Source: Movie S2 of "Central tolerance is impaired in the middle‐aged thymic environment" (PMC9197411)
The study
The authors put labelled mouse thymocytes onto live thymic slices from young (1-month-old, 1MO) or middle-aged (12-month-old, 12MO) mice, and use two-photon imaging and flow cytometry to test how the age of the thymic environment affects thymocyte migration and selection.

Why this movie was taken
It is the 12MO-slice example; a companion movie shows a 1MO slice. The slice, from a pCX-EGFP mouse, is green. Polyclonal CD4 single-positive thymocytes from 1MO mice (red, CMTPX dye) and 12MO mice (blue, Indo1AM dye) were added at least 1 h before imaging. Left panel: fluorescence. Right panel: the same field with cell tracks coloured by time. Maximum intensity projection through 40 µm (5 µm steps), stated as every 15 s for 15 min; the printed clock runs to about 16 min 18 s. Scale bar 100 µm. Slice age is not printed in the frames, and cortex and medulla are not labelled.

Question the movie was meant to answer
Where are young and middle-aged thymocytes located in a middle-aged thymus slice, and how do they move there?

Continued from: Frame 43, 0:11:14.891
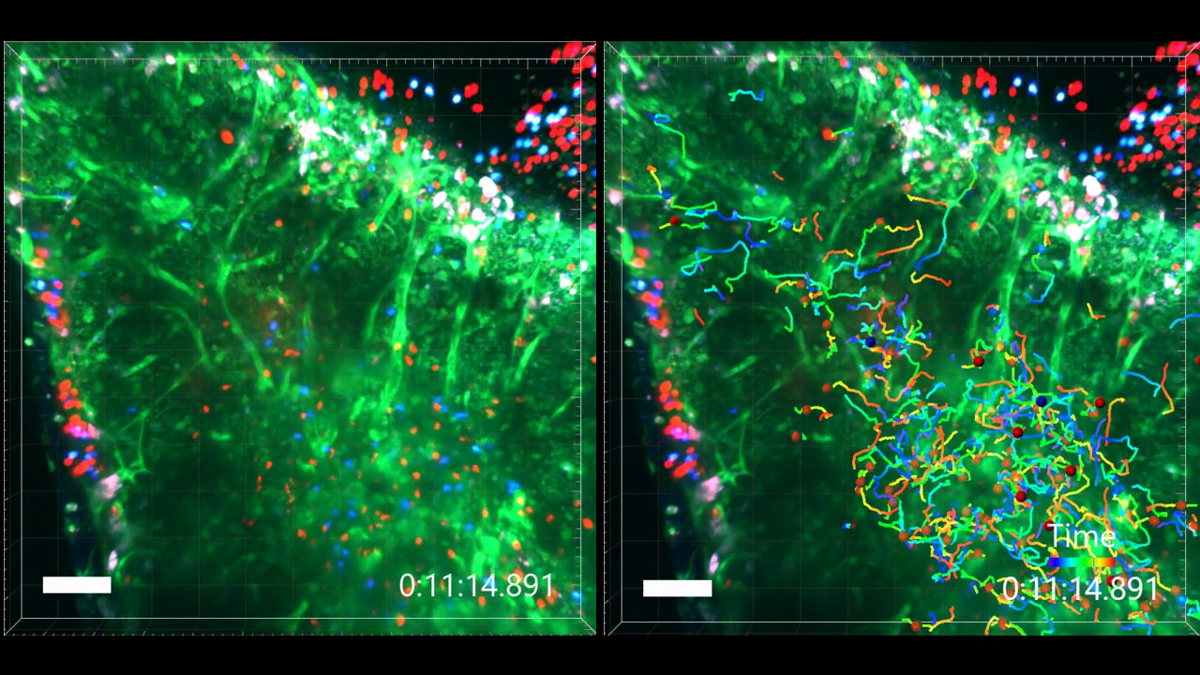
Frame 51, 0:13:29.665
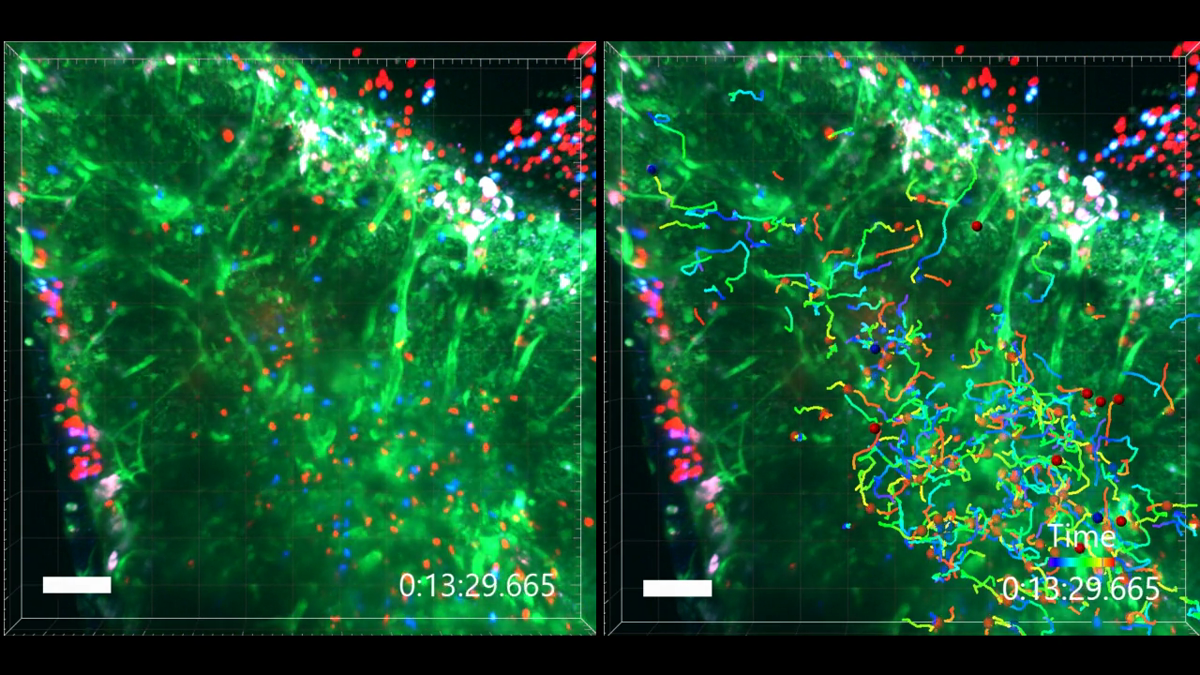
Thymocytes carry on patrolling locally, each switching between pausing and crawling, and the crowd stays mixed within the interior, probably medullary, zone. Beneath the large EGFP strand, the Indo1AM-labelled cell that had been creeping deeper overlaps a second Indo1AM-labelled cell and a CMTPX-labelled one for about half a minute. When they separate, one Indo1AM-labelled cell lies deeper and soon fades from the imaged volume, while the other heads back toward the capsule, about 25 µm in 67 s. Which is which cannot be told, so the tracking marker's last jump inward is not evidence of a sprint. Brief crowding like this may itself turn cells around.

At the zone's tip, the tracked Indo1AM-labelled cell shifts by about 10 µm after its long stay, so its hold was not permanent. At the flank, the CMTPX-labelled cell that paused before holds within a few micrometres for another 135 s, and a neighbour holds for about two minutes. Such arrest fits prolonged antigen contact, but confinement or poor health remain possible.

In the probable cortex, one CMTPX-labelled cell crawls about 20 µm farther from the zone in 50 s. Another, near the capsule, never moves; its marker appears late on a cell already there, so it is not an arrival.

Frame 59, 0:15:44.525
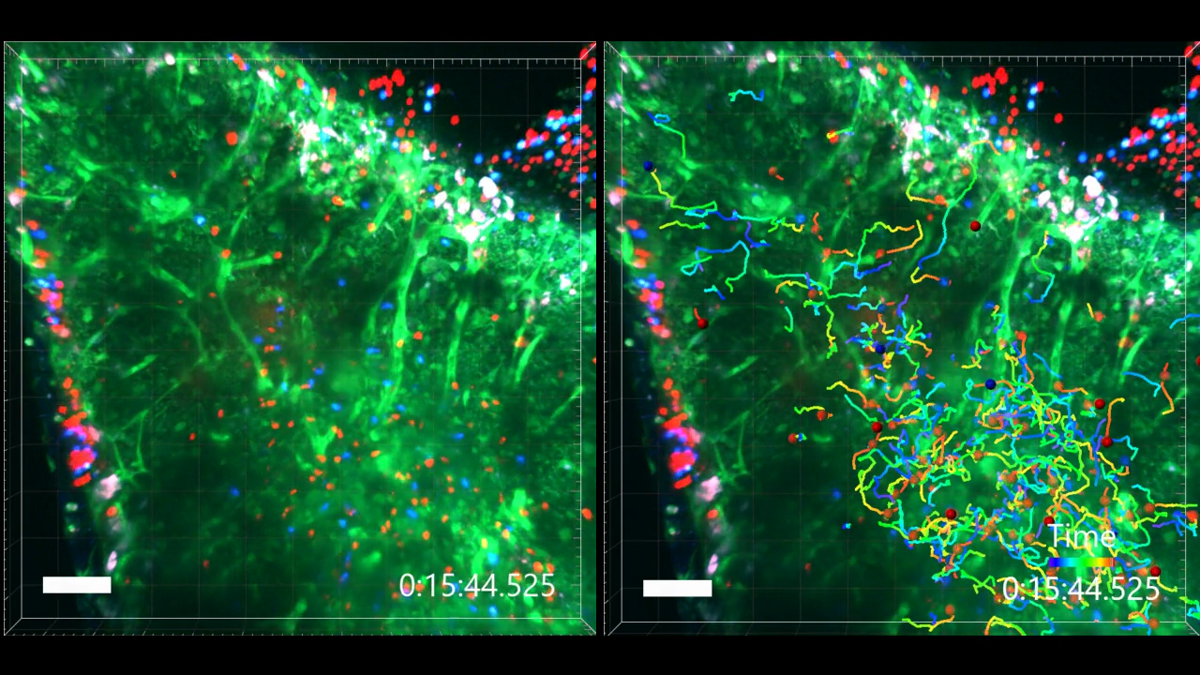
Thymocytes remain concentrated in the mixed interior crowd, but some individuals now make long runs inside it. At the flank of the interior, probably medullary, zone, a CMTPX-labelled cell that had been holding travels about 60 µm deeper in 135 s, while a CMTPX-labelled neighbour barely moves. Below the large EGFP strand, an Indo1AM-labelled cell starts slowly, crawls about 35 µm sideways, then slows. Cells sharing nearly the same stroma can therefore differ sharply, so arrest probably depends on each cell's receptor, contacts or health rather than on the place alone. The Indo1AM-labelled cell at the tip holds again, within about 7 µm, and a CMTPX-labelled cell comes to lie against it for over a minute. Contact between thymocytes, or a shared antigen-presenting cell, could produce such pairing, as could overlap in depth.

At the capsule-like margin, an Indo1AM-labelled cell moves about 20 µm in 67 s parallel to the edge. Although it prolongs the line of the earlier outward run, it is probably another cell that already lay ahead of the runner; an Indo1AM-labelled cell still sits where that run ended and has slipped inward. The edge cell loses its marker without visibly leaving the tissue.

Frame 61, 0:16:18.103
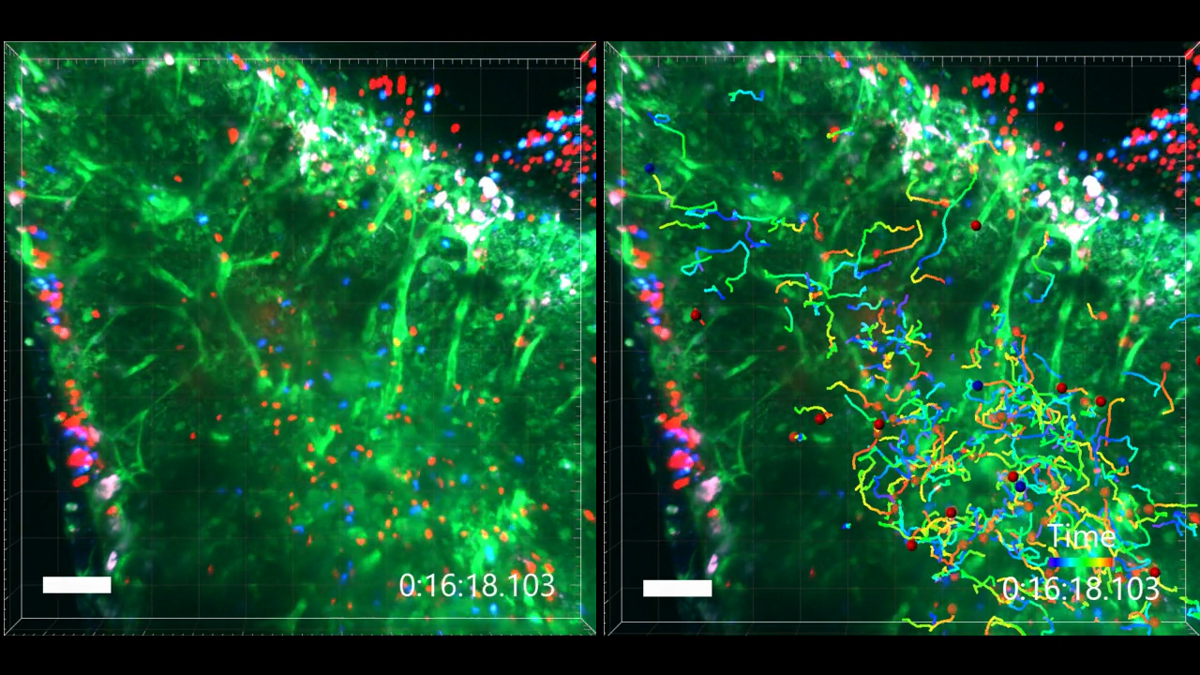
Thymocytes of both donor ages end the movie still crawling locally, intermingled in the interior, probably medullary, zone. Below the large EGFP strand, the Indo1AM-labelled cell that had slowed sets off again, covering about 20 µm in 34 s at a steady pace, so its slowdown was a pause rather than arrest. Several tracked CMTPX-labelled cells in and beside the zone shift by only a few micrometres meanwhile, consistent with antigen contact, crowding or poor health. The one just beneath the capsule also stays put, while another in the probable cortex moves roughly 10–15 µm. The tracked Indo1AM-labelled cell at the zone's tip loses its marker but is still visible there, so it has neither left nor died.

Over 16 minutes the zone stayed mixed without a visible net flow, but its balance shifted: countable CMTPX-labelled cells rose by about half, from roughly 35 to 53, while Indo1AM-labelled cells stayed near 28. Too few cells cross the zone's border in view to explain this, so many probably crawled in from above or below the imaged depth. This 12MO stroma therefore still supports accumulation and motility of both donors, probably through retention cues. Whether age changes speed or selection needs replicate slices, the 1MO comparison and cell-fate data.

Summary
Maturing CD4 thymocytes normally follow chemokines into the medulla, where crawling brings their receptors against self-antigens on epithelial and dendritic cells. By 0:00, after at least an hour on the 12MO slice, CMTPX-labelled young and Indo1AM-labelled middle-aged cells had already gathered in an interior, brighter EGFP zone, probably medulla. Per area of tissue, each donor was about three times denser there than outside it, mainly probable cortex.

Until 16:18 they patrolled this zone by winding, mostly local crawling at roughly 12–15 µm/min in both donors, while the stroma stayed fixed and the crowd showed no visible net flow. Countable CMTPX-labelled cells in the zone rose by about half, whereas Indo1AM-labelled cells did not change. Individual cells switched between runs and pauses: one CMTPX-labelled cell ran about 45 µm before 5:37, another about 60 µm before 15:44, while a neighbour held for minutes. The longest run followed was in the probable cortex and directed outward: an Indo1AM-labelled cell crawled about 125 µm toward the capsule between about 3:05 and 8:43, then stopped. Retention cues and antigen contacts probably explain zone and pauses, but neither was visible.

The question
Young and middle-aged thymocytes both concentrate, intermingled, in the interior, probably medullary, zone, with a minority in the probable cortex. Both crawl along winding paths, pausing and occasionally running, and their median speeds in the zone are alike. The movie answers this partly. Location is clear relative to tissue structure at 0:00, 5:37, 11:14 and 16:18, but the regions are unlabelled. Movement is shown by changing cell positions and by the tracks; the full track overlay, present from 0:00, is densest in the interior. In the companion 1MO slice the two donors are also alike in speed, but one field per age cannot show an effect of the aged environment; that needs replicate slices. Donor and dye also change together here. Selection itself is not visible.

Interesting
First, at the zone's upper tip, near the lower end of an EGFP strand, two Indo1AM-labelled cells approach each other, stay in apparent contact from about 3:56 to 8:43, then part; a CMTPX-labelled cell later lies against the one that remained, from about 14:20. This could be a perivascular, antigen-presenting niche, direct thymocyte contact, or overlap in depth. Closeness and parting are clear, the cause is not; single-plane imaging with CD31, CD11c and keratin 5 staining, and calcium imaging, would test it.

Second, neighbouring cells of the same donor differ sharply in persistence, clearest near 15:44. Receptor specificity or antigen contact could cause this, as could cell health. The variation is fairly certain, its cause is not; single-specificity TCR thymocytes, MHC class II blockade and a viability dye would separate these.

Third, labelled cells, mostly CMTPX-labelled, build up steadily along the lateral slice edge from 0:00 until about 14:37 and remain there at 16:18, while CMTPX-labelled cells also increase in the zone. The two may share a cause, continued delivery and entry of young cells, or the edge cells may settle passively and the zone gain cells through a small change in imaged depth. Both increases are fairly certain, the link a guess; longer imaging with fixed cells or beads, dye swap and integrin blockade would help.

